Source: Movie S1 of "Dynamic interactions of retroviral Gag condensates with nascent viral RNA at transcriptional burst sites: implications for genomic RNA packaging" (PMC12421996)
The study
The authors use live-cell confocal imaging in QT6 quail fibroblasts to examine how RSV Gag, which passes through the nucleus, relates in space and time to sites where viral RNA is being transcribed.

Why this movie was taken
It is the basic live recording, with particle tracking. The cells carry a doxycycline-inducible RSV provirus with 24 MS2 stem-loops that mark only unspliced viral RNA; induction was for about 22 h. Green is the YFP-tagged MS2 coat protein, which binds those loops; it carries nuclear import and export signals so that unbound nuclear background stays low. The brightest green object in a nucleus is taken as the transcription site. Red is Gag-SNAPTag labelled with JF549. Circles and lines are tracking overlays added by software. Single panel, one frame every 1.04 s, clock running from 0 to about 6 min 23 s. Scale bar 0.7 µm.

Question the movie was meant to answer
How are a Gag focus and the viral RNA focus in the nucleus positioned relative to each other over time, and do their brightness and size change?

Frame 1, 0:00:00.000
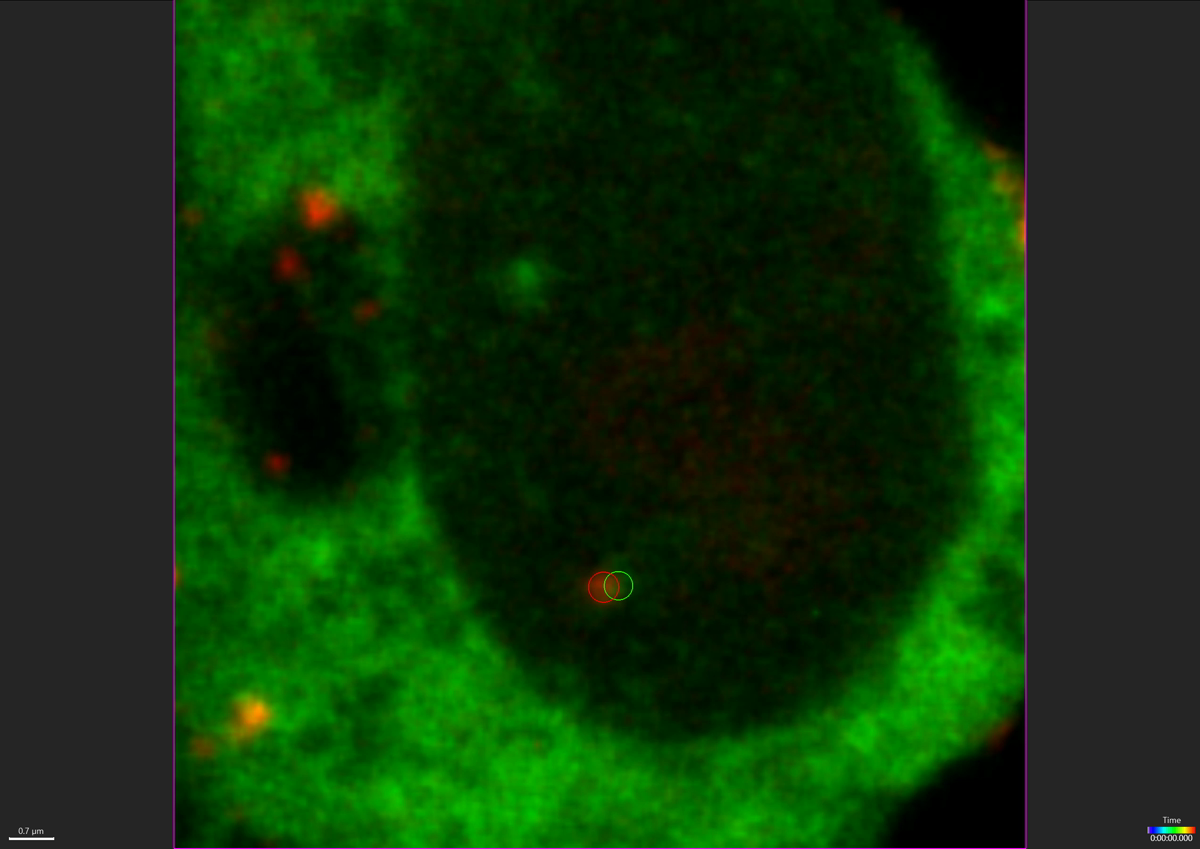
This quail fibroblast is running an induced RSV provirus: host RNA polymerase II transcribes it, and the unspliced transcript serves both as mRNA for Gag and as the genome Gag must package. Gag is made in the cytoplasm. Other work shows that it enters the nucleus and leaves by CRM1-dependent export, so it could meet genomic RNA near its birthplace. The movie probes whether such a meeting is brief or sustained.

The cell is already well into expression. MS2 coat protein fills the cytoplasm and is sparse in the nucleus, as its export signal should ensure; since it also fluoresces unbound, this haze cannot be read as viral RNA alone. Inside the nucleus, a compact Gag focus lies a micron or two from the envelope, and the tracker puts an RNA spot about 0.2 µm away, near the resolution limit. That RNA signal is barely above background, whereas a second, Gag-free RNA focus is plainer, so which one is the transcription site is not yet obvious. Faint diffuse Gag in the nuclear interior may be nucleolar. In the cytoplasm, one focus carries both signals, probably a Gag–RNA complex, while Gag puncta cluster around a coat-protein-poor compartment, possibly a vacuole. One frame cannot distinguish binding from chance proximity.

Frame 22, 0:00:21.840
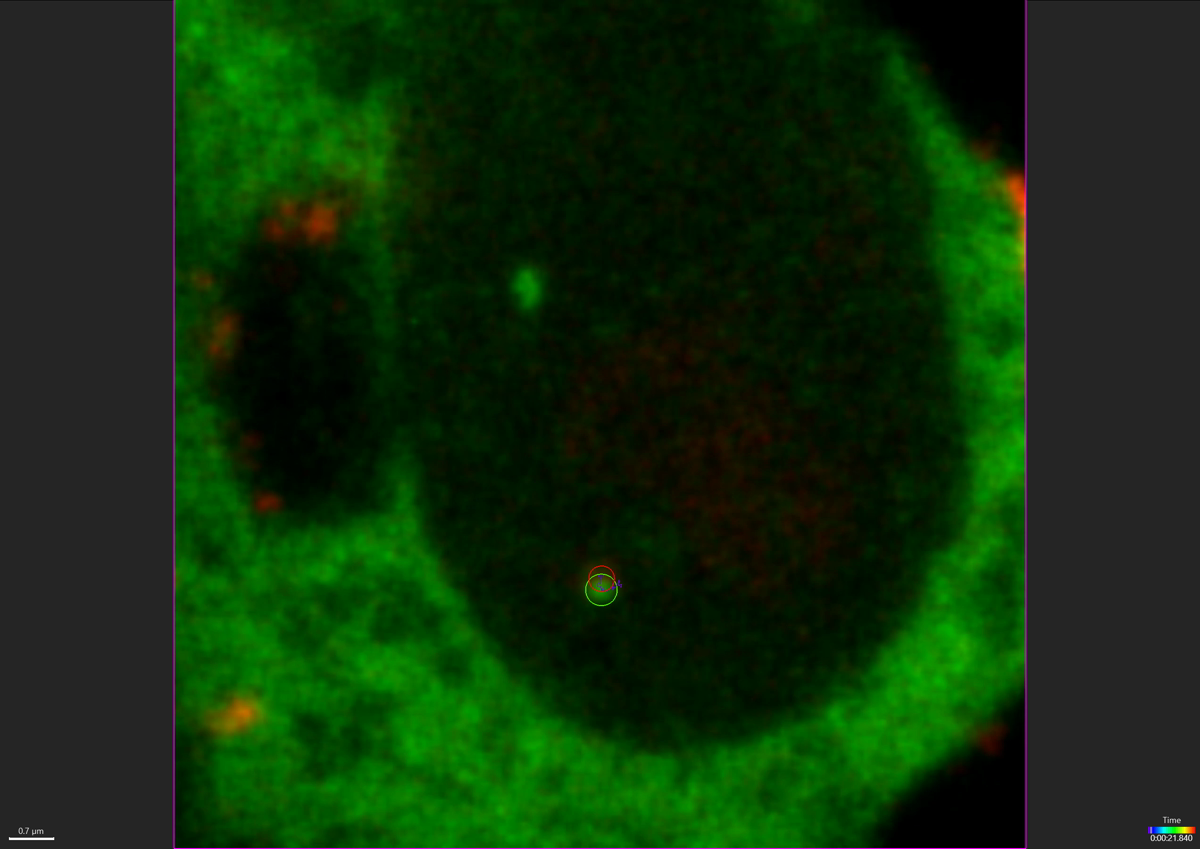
The viral RNA beside Gag gathers from a diffuse haze into a compact spot, more than doubling its peak within about 20 s, while Gag dims to nearly half. The two stay within about 0.3 µm throughout, which makes a chance crossing less likely. Gag ends only about 0.2 µm from where it began, although a freely diffusing particle could cross microns in this time, so it is probably held by chromatin or another nuclear structure. The RNA shifts from beside Gag to partly overlapping it, which suggests local jostling around a shared anchor, but the remaining offset is too small to prove contact.

A burst of nascent transcripts would concentrate coat protein like this. The opposite fall in Gag offers another reading: Gag and RNA may lie at slightly different depths, with the RNA coming into focus as Gag leaves it, so overlap in this plane need not mean touching.

The Gag-free RNA focus also becomes brighter and more compact, so focus probably contributes. The two RNA foci end about equally bright, leaving the transcription site's identity uncertain. In the cytoplasm, the putative vacuole looks wider and Gag puncta line its edge, favouring association with its membrane.

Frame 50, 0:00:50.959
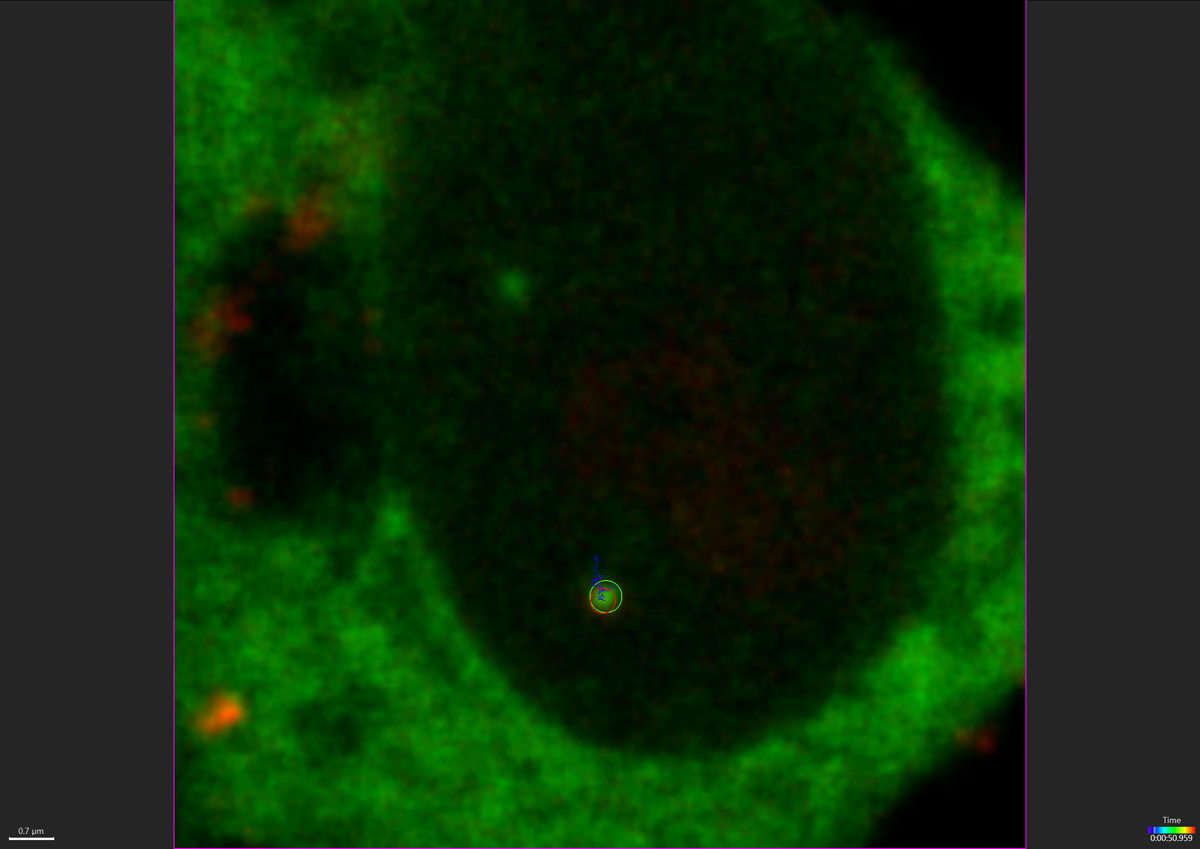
Gag leaves the RNA spot and comes back, so the association looks loose and reversible. Gag stays within about 0.25 µm of the spot for some 13 s, then moves off toward the nuclear interior to about 0.65 µm, clearly beyond the resolution limit. It returns abruptly: two consecutive one-second steps of about 0.3 µm put it back on the RNA. The RNA spot moves little, as expected of nascent transcripts tethered to chromatin. My earlier shared anchor now looks unlikely: the RNA is probably fixed while Gag explores around it, perhaps rebinding RNA or a nearby protein. Gag is at least as bright when far away as during contact, and it is caught halfway on its return with no second Gag focus at the RNA, which favours one particle travelling rather than two linked into one track.

The tracked RNA strengthens further and ends brighter than the Gag-free RNA focus, which holds or dims slightly and shifts about 0.2 µm. By the brightest-focus rule, the RNA beside Gag now qualifies as the transcription site. The cytoplasmic Gag focus keeps a modest excess of coat protein over the surrounding cytoplasm, consistent with a more stable Gag–RNA complex.

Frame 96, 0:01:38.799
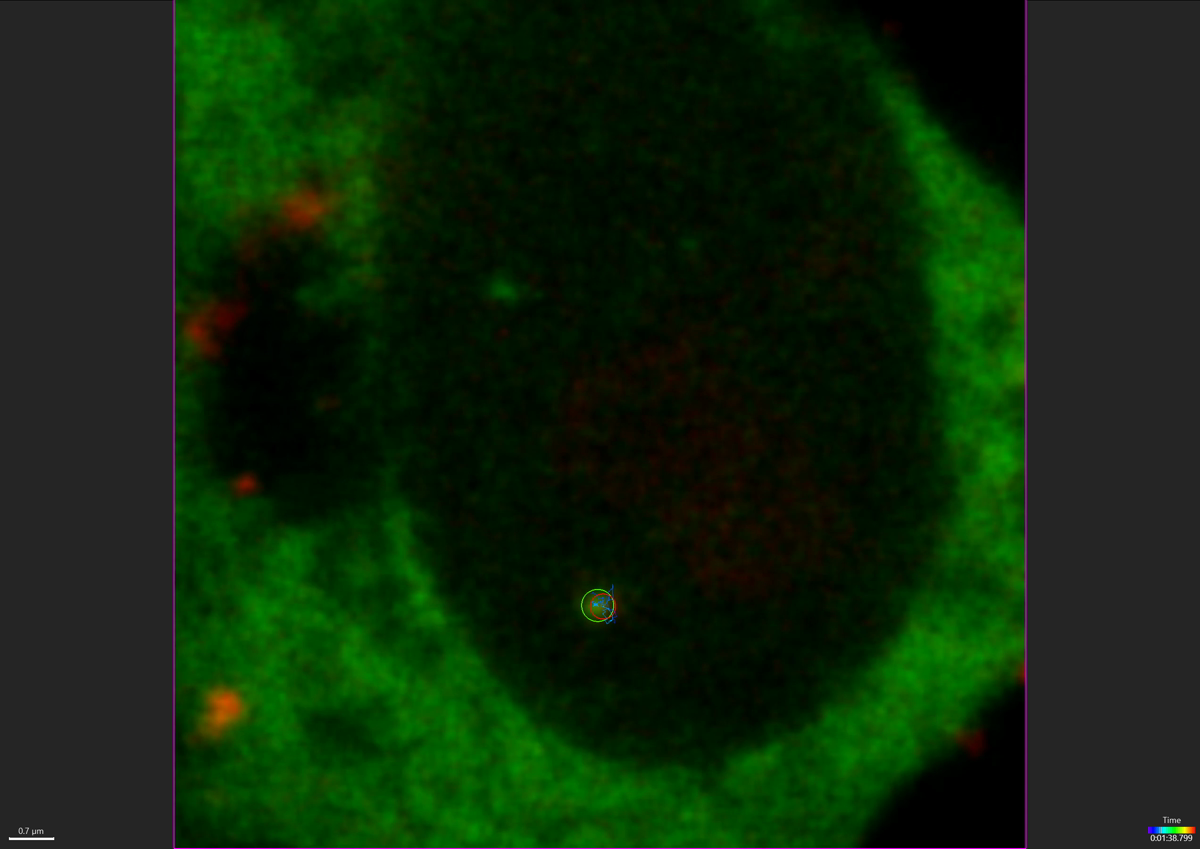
Gag repeats its departure and return, so it appears confined around the RNA site without being locked to it. Within about 8 s Gag lies nearly 0.5 µm away, this time toward the lower pole of the nucleus rather than the interior; by about 14 s it overlaps the RNA again. It stays close for some 15 s, separates to about 0.4 µm, then rejoins by the end. Gag is as bright or brighter on these excursions than while overlapping, so it stays trackable throughout. Repeated returns favour one particle on a soft tether, or caged by surrounding chromatin, over a series of chance arrivals. Weak, multivalent binding to RNA or a transcription-associated protein could probably do this.

The tracked RNA ends about 0.2 µm from its starting point, and the nuclear outline drifts by a similar amount, so much of this is nuclear movement. The tracked RNA holds its brightness although the coat-protein background is bleaching, and it now clearly outshines the Gag-free RNA focus. That focus flickers in shape and brightness yet stays local, so it too could be a chromatin-bound transcription site, perhaps a second provirus. Neither Gag nor RNA shows a sustained gain in brightness or size.

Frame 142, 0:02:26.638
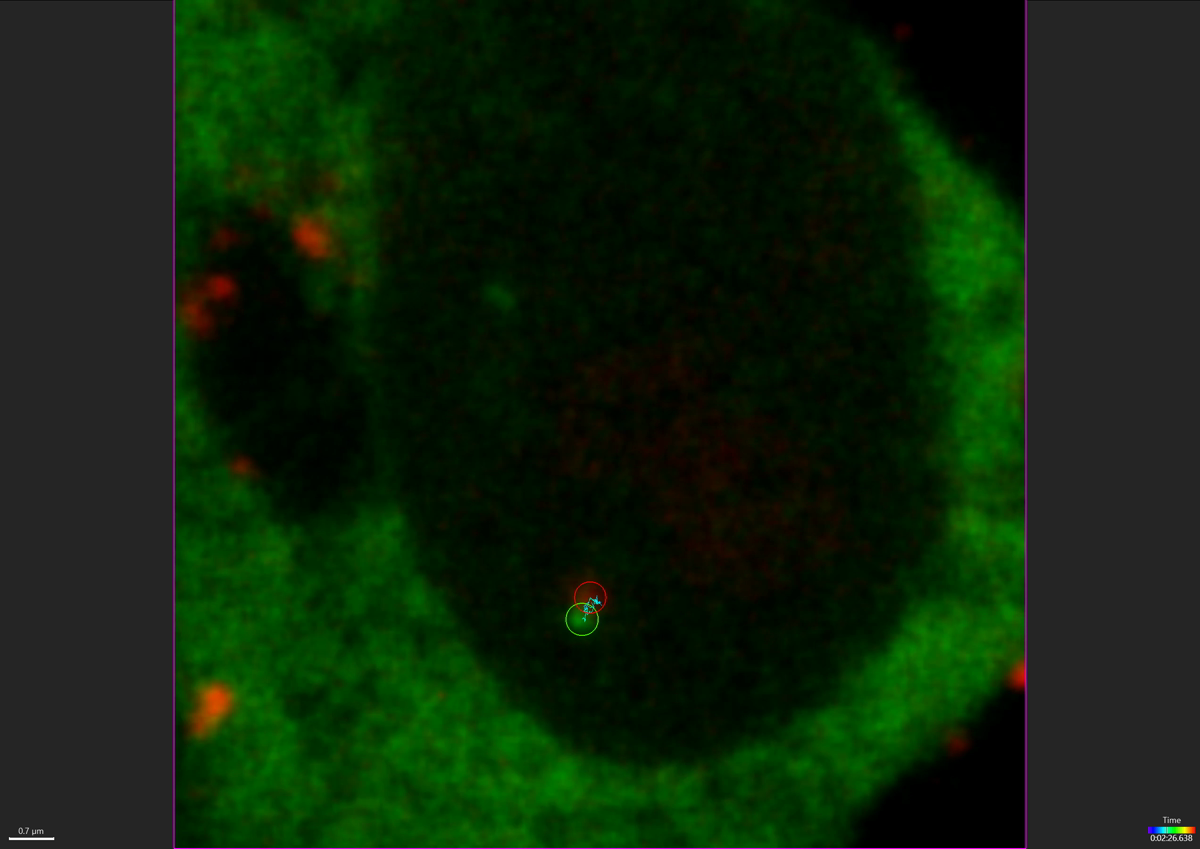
Gag continues to hover around the RNA site, but this time the RNA also moves. Gag slips to nearly 0.3 µm by about 16 s, overlaps the RNA again at about 25 s, then separates to nearly 0.4 µm and is still apart at the end. That last gap opens largely because the RNA spot shifts about 0.2 µm toward the nearby envelope while Gag moves little. The Gag-free RNA focus barely moves meanwhile, so whole-nucleus drift does not readily explain it. My earlier picture of fixed RNA with Gag exploring around it was too rigid: a chromatin-tethered gene can probably jostle this far, although localisation error contributes, and a released transcript is possible.

Gag roughly doubles in brightness as it parts from the RNA, then settles back somewhat. The RNA falls to about half over the same 20 s and recovers by the end. These opposite changes could mean Gag gathering while transcripts thin out, or the two foci sitting at different depths. The Gag-free focus fades further than bleaching alone predicts, through reduced transcription or focus, while the tracked RNA ends about twice as bright. In the cytoplasm, Gag puncta rearrange but stay on the putative vacuole's rim, supporting membrane association.

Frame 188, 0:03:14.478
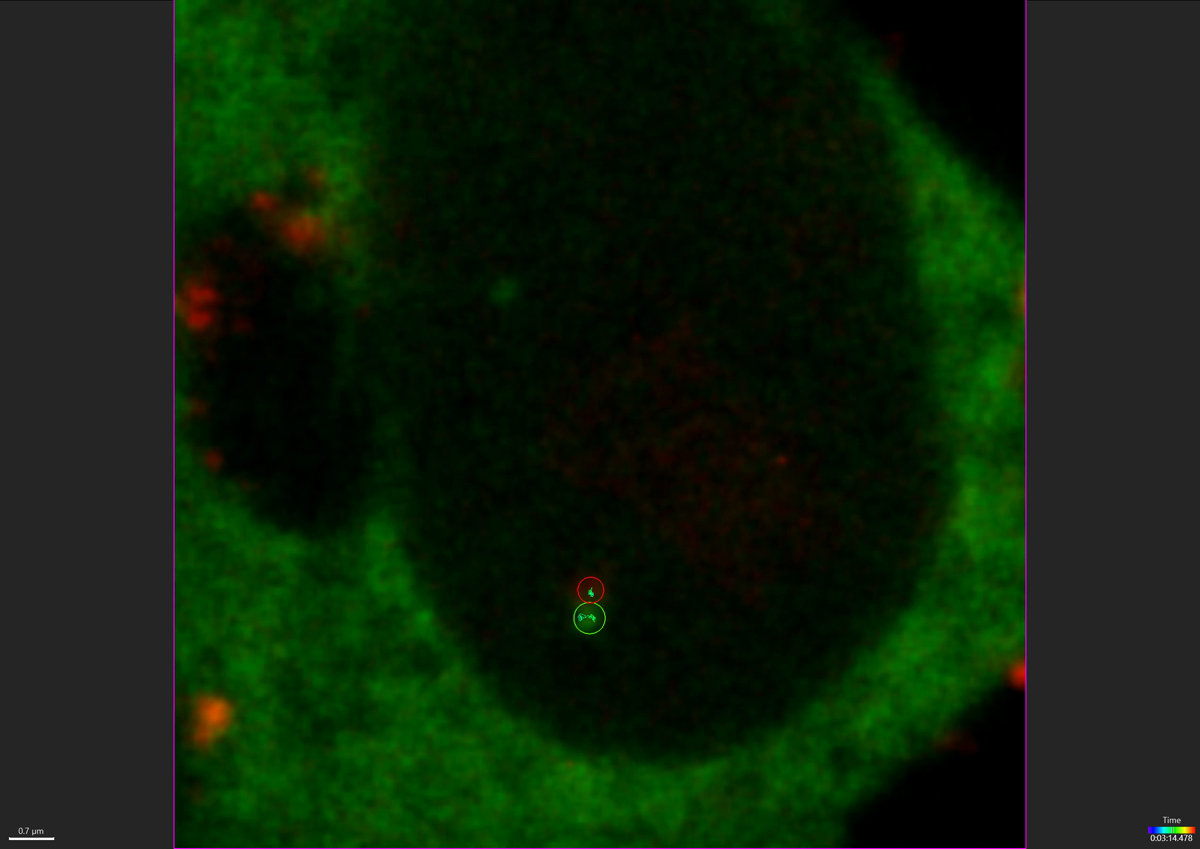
Gag now settles beside the RNA instead of cycling back onto it. The two stay about 0.35–0.5 µm apart throughout these 48 s, with no clear return to overlap, the longest separation so far. Channel misalignment is unlikely to explain the gap, since Gag and RNA overlapped here earlier and still coincide in the cytoplasmic focus. Both move less than about 0.2 µm overall, so each is probably held in the same chromatin neighbourhood. Gag need not be bound to this RNA to linger nearby, which weakens my soft-tether idea and favours caging or separate anchors.

Gag's brightness swings roughly twofold over ten seconds or so, peaking near 20 s and dimmer over the last 10 s. It could be gaining and losing molecules or moving through the focal plane; such reversals are not bleaching. The RNA dips at the very end, but for most of the interval it stays about twice as bright as the Gag-free RNA focus, so it remains the better candidate for the transcription site. Gag puncta keep rearranging along the putative vacuole's rim.

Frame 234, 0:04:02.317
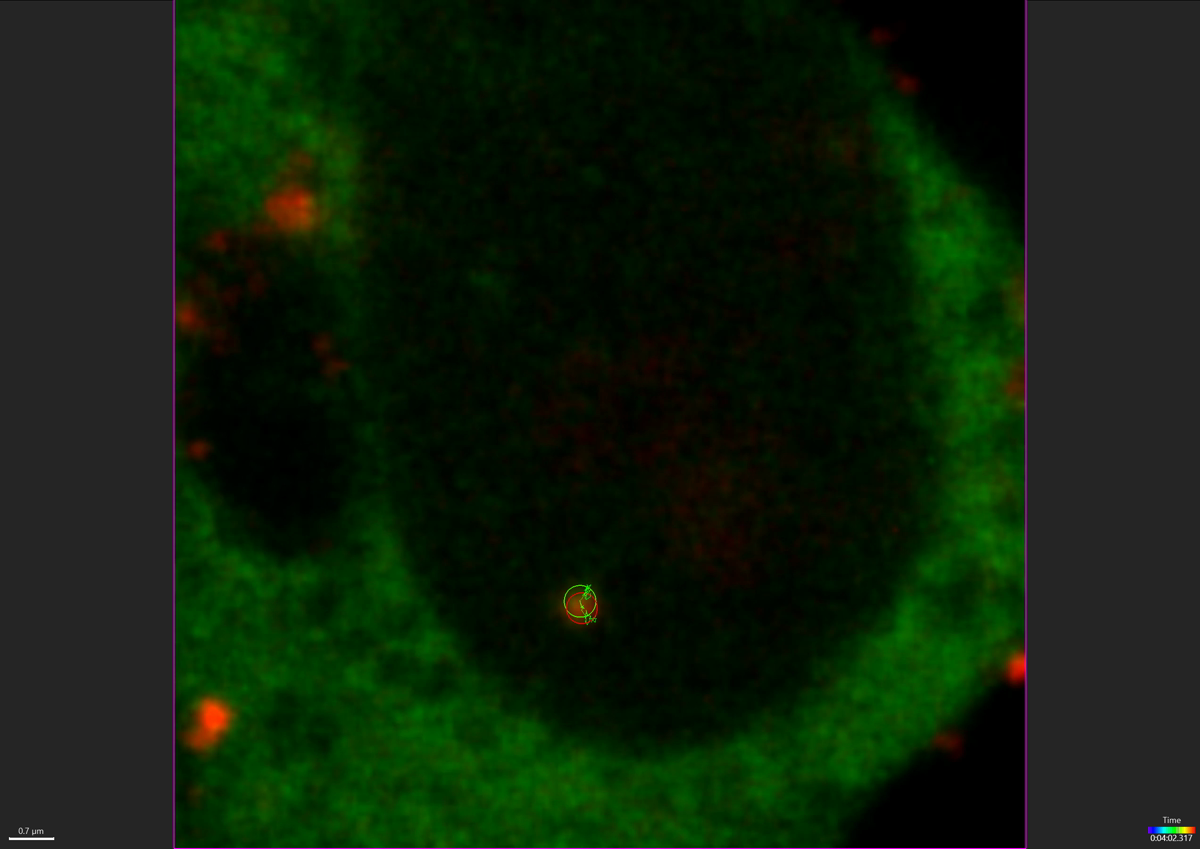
Gag rejoins the RNA site after more than a minute apart, so the long separation was not a permanent departure. The gap first widens to about 0.5 µm over some 17 s, then closes over the next 30 s until the two overlap within about 0.1 µm. Over the interval the RNA shifts about 0.3 µm, much as the nuclear outline and the Gag-free RNA focus do, so its motion is probably mostly nuclear drift. Gag ends displaced largely the opposite way, so it moved relative to its surroundings rather than being carried along.

This slow approach and overlap fit a Gag particle roaming a small chromatin cage and re-engaging RNA or a nearby protein. A loose tether, which I downgraded last time, becomes plausible again, although caging alone could allow re-encounter.

Gag recovers its brightness and is a strong focus on rejoining, with no clear change in width, so bleaching cannot explain its earlier dimming. Recruitment of more Gag or a return into focus could. The Gag-free RNA focus fades meanwhile, but the tracked RNA only keeps pace with general coat-protein bleaching, so transcripts at Gag's site are not clearly changing.

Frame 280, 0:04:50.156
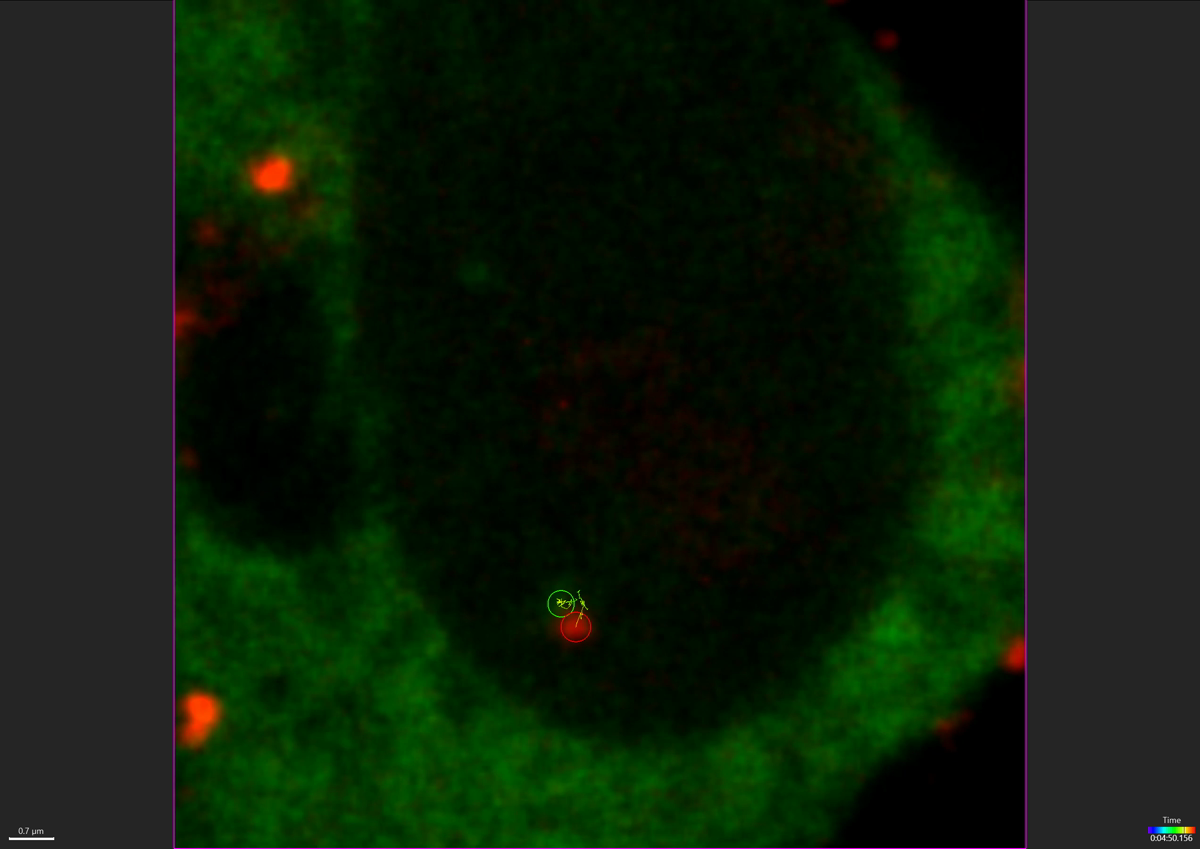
Gag lets go of the RNA site again, and near the end the RNA spot itself begins to fade and spread. Gag and RNA overlap for the first 12 s or so, lie about 0.3 µm apart by about 24 s, and end near 0.4–0.5 µm. The RNA opens the first gap by shifting gradually alongside the nearby envelope; only part of this is whole-nucleus drift, which the Gag-free RNA focus shares. Gag then widens it with its own move, mostly in the last 15 s, ending about 0.2 µm closer to the envelope. Gag and RNA are therefore not rigidly coupled, which fits brief contacts within a shared chromatin neighbourhood.

The RNA is bright until about 30 s, then its peak falls by more than half within 10 s and the spot broadens. The Gag-free focus and nuclear background do not fall with it, so bleaching is not the cause; transcripts dispersing or the site leaving focus could be. Gag brightens as the RNA fades, so the two may lie at different depths, or Gag may be recruiting more molecules.

In the cytoplasm, a large Gag focus beside the putative vacuole moves roughly 0.6 µm and becomes brighter and more compact, perhaps by clustering or by coming into focus.

